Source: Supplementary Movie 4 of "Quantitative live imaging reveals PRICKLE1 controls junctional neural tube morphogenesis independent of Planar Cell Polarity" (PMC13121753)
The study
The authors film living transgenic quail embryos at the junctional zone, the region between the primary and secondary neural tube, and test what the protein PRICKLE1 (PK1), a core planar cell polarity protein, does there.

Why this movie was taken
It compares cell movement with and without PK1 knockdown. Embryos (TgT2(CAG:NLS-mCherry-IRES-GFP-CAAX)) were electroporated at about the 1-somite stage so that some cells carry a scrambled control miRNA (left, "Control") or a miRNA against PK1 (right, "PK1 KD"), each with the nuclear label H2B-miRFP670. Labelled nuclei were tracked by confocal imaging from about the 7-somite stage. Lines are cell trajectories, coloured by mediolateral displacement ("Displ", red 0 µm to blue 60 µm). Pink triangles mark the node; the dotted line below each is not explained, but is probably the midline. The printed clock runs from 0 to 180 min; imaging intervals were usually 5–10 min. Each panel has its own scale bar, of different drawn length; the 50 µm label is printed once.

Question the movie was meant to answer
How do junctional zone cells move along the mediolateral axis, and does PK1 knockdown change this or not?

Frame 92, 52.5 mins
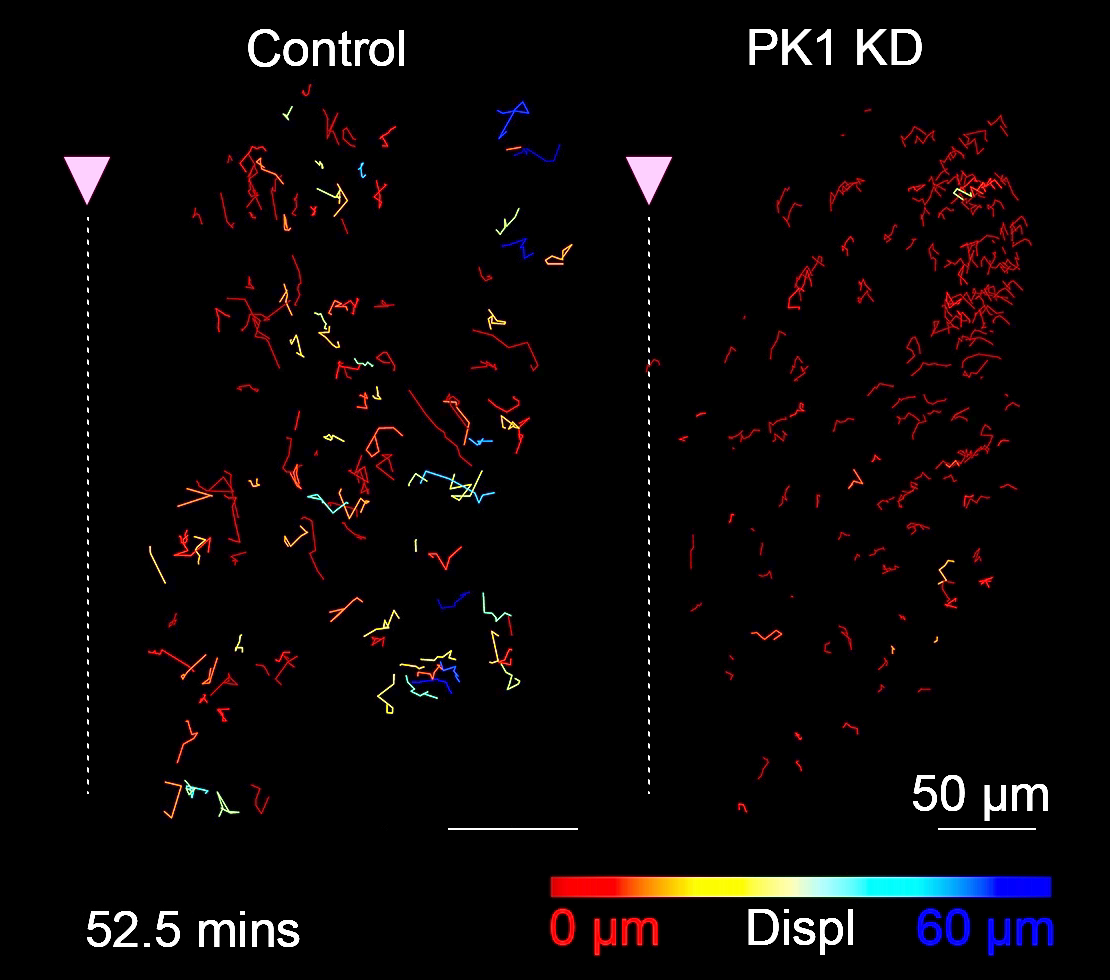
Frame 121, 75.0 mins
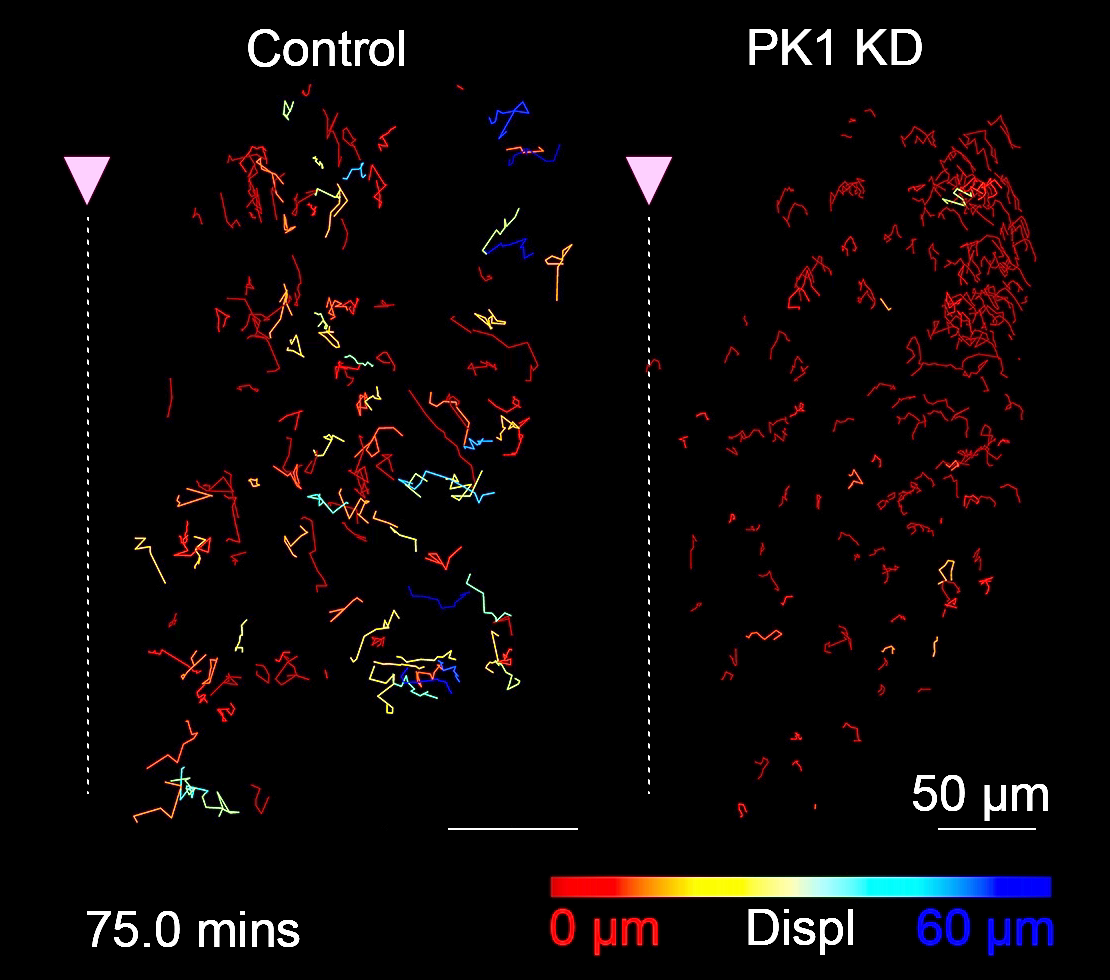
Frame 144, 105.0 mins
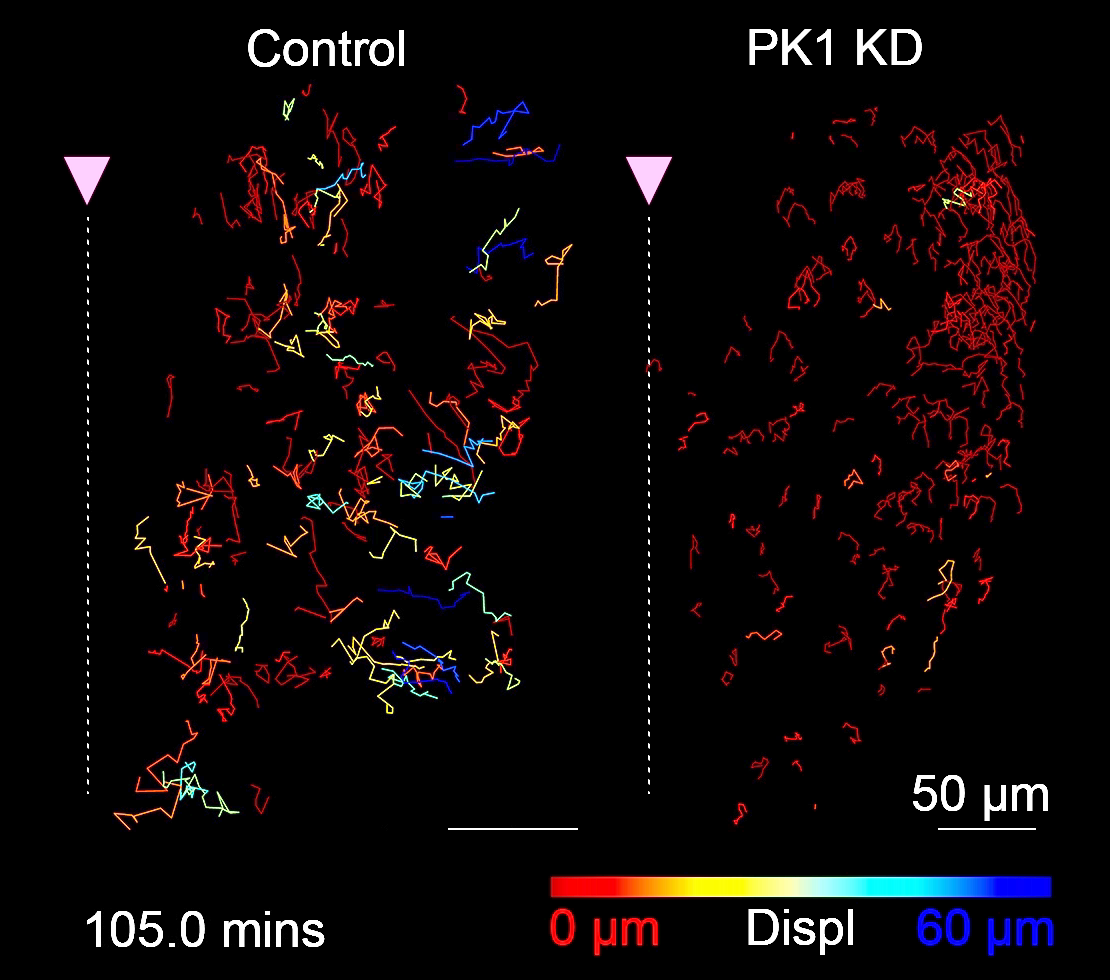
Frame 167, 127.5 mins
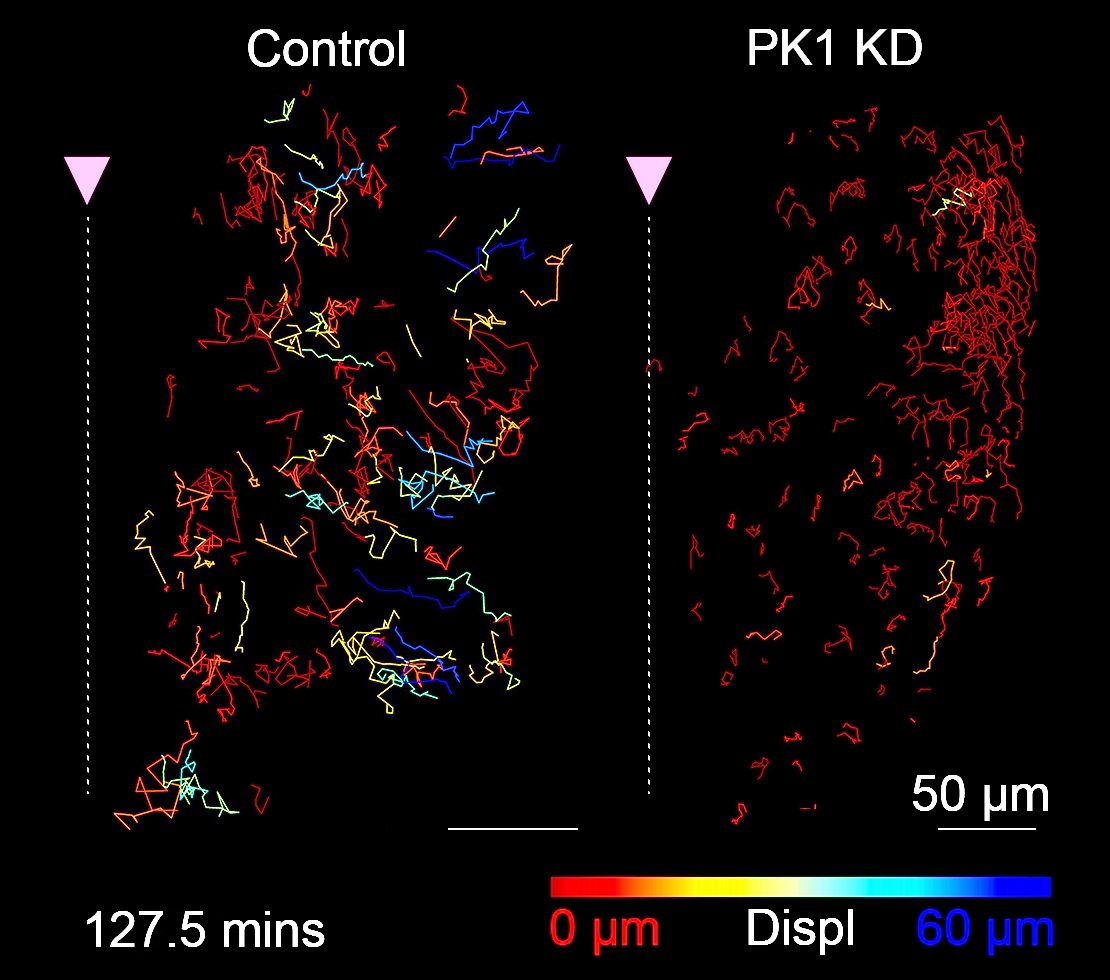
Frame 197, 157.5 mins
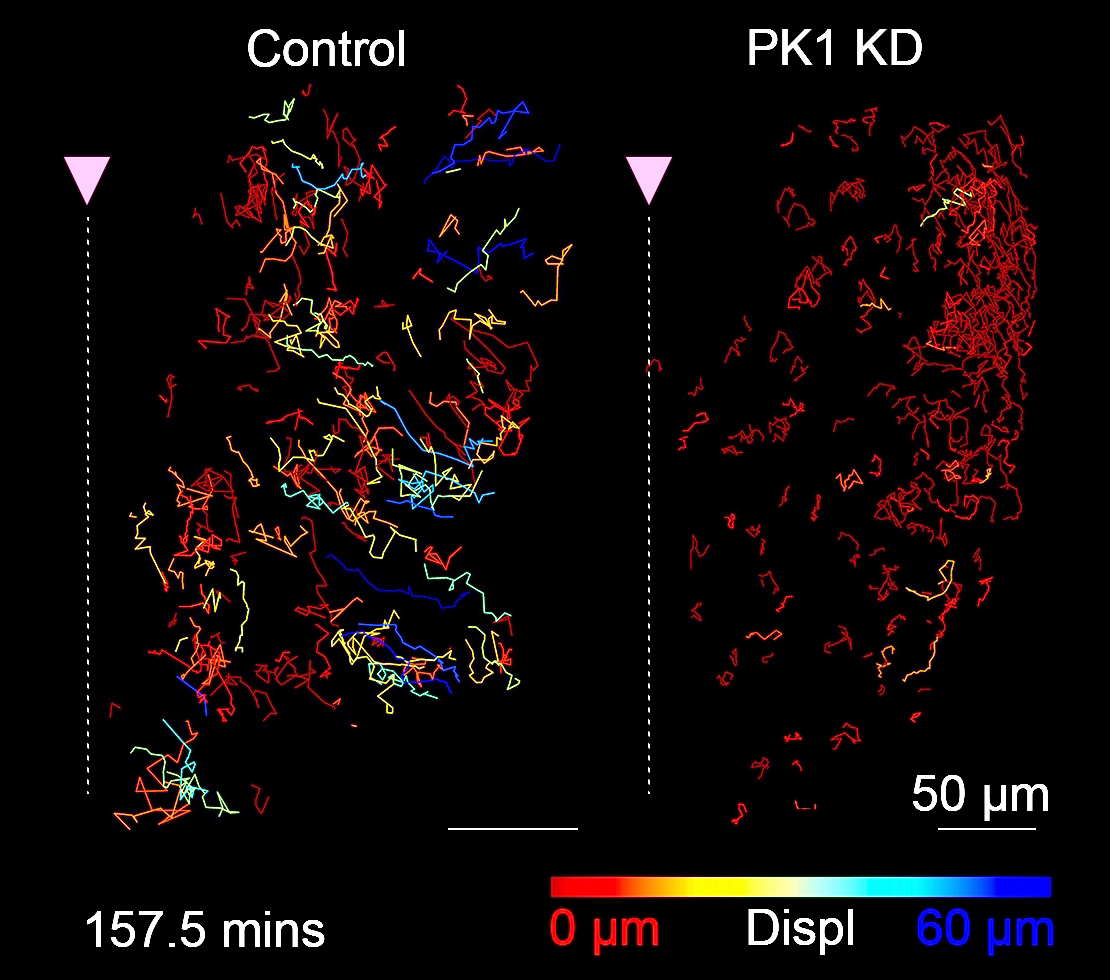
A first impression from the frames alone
Control tissue narrows without lengthening: anterior and posterior cells approach each other along the axis. Seen: lateral cells run medially while many posterior ones angle headward and anterolateral ones edge tailward. Tracked cells draw together on both axes instead of spreading along the body axis. Established: classical convergent extension pairs narrowing with lengthening. Inference: the tissue must thicken, fold, or lose cells from the surface by ingression, so this may be a convergent sink around the junctional zone. A companion view with ventral movement of medial cells fits that.

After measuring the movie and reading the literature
Junctional zone cells draw together along both axes
In 2 of 2 quail embryos with normal PK1 that could be tracked, labelled cells behind the node drew together sideways by about 5% per hour and head-to-tail by about 2-3% per hour on average, instead of spreading lengthwise; why they do so is not shown.

What could not be tested comes first. There are no 3D tracks, no correction for tissue curvature and no test linking ingression to axial approach, and there is one control and one knockdown panel. The cause is therefore inferred.

If the junctional zone narrowed by ordinary convergent extension, its cells should spread apart along the body. The first reader saw the opposite. I rebuilt the trails step by step and measured how velocity varies with position. In 281 control fragments, cells approach across the body at about 5% per hour and along it at about 2.4%; both intervals exclude zero. This is a bias among noisy tracks: about 60% of posterior fragments move headward and 65% of the most anterior move tailward. Synthetic tracks show that the method would have detected extension.

Movie S2 repeats it, with 286 fragments giving -0.048/h across and -0.029/h along. So 2 of 2 normal-PK1 embryos agree on average. They do not agree in detail. Control shortening is strongest laterally and absent in the middle band, whereas S2 is strongest medially. Control shortening is not significant in the first half alone or, narrowly, when cells near the node are excluded, and S2 stops narrowing in its second half.

The knockdown embryo shows no net area change. Its axial slope is -0.012/h alone and -0.001/h once mediolateral position is included; far pairs close as often as in control, 62% against 61%. PK1 dependence of the axial part is suggestive only.

Loss of projected area requires thickening, folding, denser packing or loss of cells from the surface. Ingression is the likeliest: S5 shows ventral movement, and the paper reports that blocking medial actomyosin blocks lateral convergence. Against it, control shortening is not centred on the medial region and track endings do not clearly mark it. Rising folds and mixed layers remain open.

The source largely has the point. Its supplementary list titles Movie S1 'JZ converges without extension', Fig 1b outlines narrow at roughly constant length, and its Discussion makes lateral convergence secondary to clearing medial cells. Figs 1 and 2 plot midline displacement and pooled directions, not axial strain. I did not open the images of Figs 3-7. Mouse work describes a narrowing and shortening neuropore.

Verdict: real as an average over two embryos and mostly in the source paper. What is added is the sign and rough rate of axial strain. 3D strain in several embryos, with ingression blocked, would decide the cause.

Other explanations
(1) Bending or fold elevation shortens the flat projection. FOR: folds elevate over this period. AGAINST: should act mainly on ML. Not excluded, since depth is not in this movie; about 25%.
(2) Extension outside the tracked field, so that only a local patch shortens. FOR: the axis elongates in S1 and the drawn zone outline is about 16% longer at 6 h than at 3 h (by eye). AGAINST: outline length is about equal at 0 and 3 h. Compatible with the local result; about 10%.
(3) Mixed layers: all labelled nuclei are projected, so epithelial and deeper cells may move differently. Untested; about 10%.
(4) Drift, field truncation or reconstruction artefact. AGAINST: drift removal, mid-positions, long tracks, synthetic recovery and S2. The synthetic test copied control starts and durations only. About 5%.
Shear is the likely source of the knockdown's apparent approach: AP -0.012 (CI -0.021 to -0.004) alone, -0.001 once ML position is included; in control -0.028 becomes -0.024.

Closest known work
Nearest, opened: PMC13121753 (source, keyword passages). Same: 'converges without extension', medial ingression, convergence depending on it. Differs: ML displacement, directions and outlines in what I saw; no axial strain or area rate.
Opened in passages: PMC5897727, mouse posterior neuropore. Same: narrowing and shortening; doubts that ML intercalation still narrows the late neuropore; Vangl2 loss delays shortening. Differs: gap size, not cell strain; mouse.
Seen as search openings only, so leads: PMC10699781 (model of gastrulation flows), PMC10171865 (apical constriction and ingression at the mouse streak), PMC7511600 (review of avian gastrulation).
Left as new: the sign and rough rate of axial strain, 2 embryos.

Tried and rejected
Image velocimetry on S1: displacements hit the search limit and correlations were low, so unused. Track endings as ingression marker: control flat, S2 slightly higher medially, uninformative. Far axial pairs: 61% closing in control, 62% in knockdown, so this measure does not separate them (pairs share tracks).
PK1 dependence, control minus knockdown AP slope: with ML position CI -0.041 to -0.007; univariate -0.034 to 0.001; matched field univariate -0.054 to -0.005; within 120 µm of midline -0.038 to 0.004. Knockdown with step drift removed: -0.007, CI -0.014 to about 0, so slight shortening there is possible. Its principal rates are -0.021 and +0.028: it deforms, with no net area change. Suggestive only.

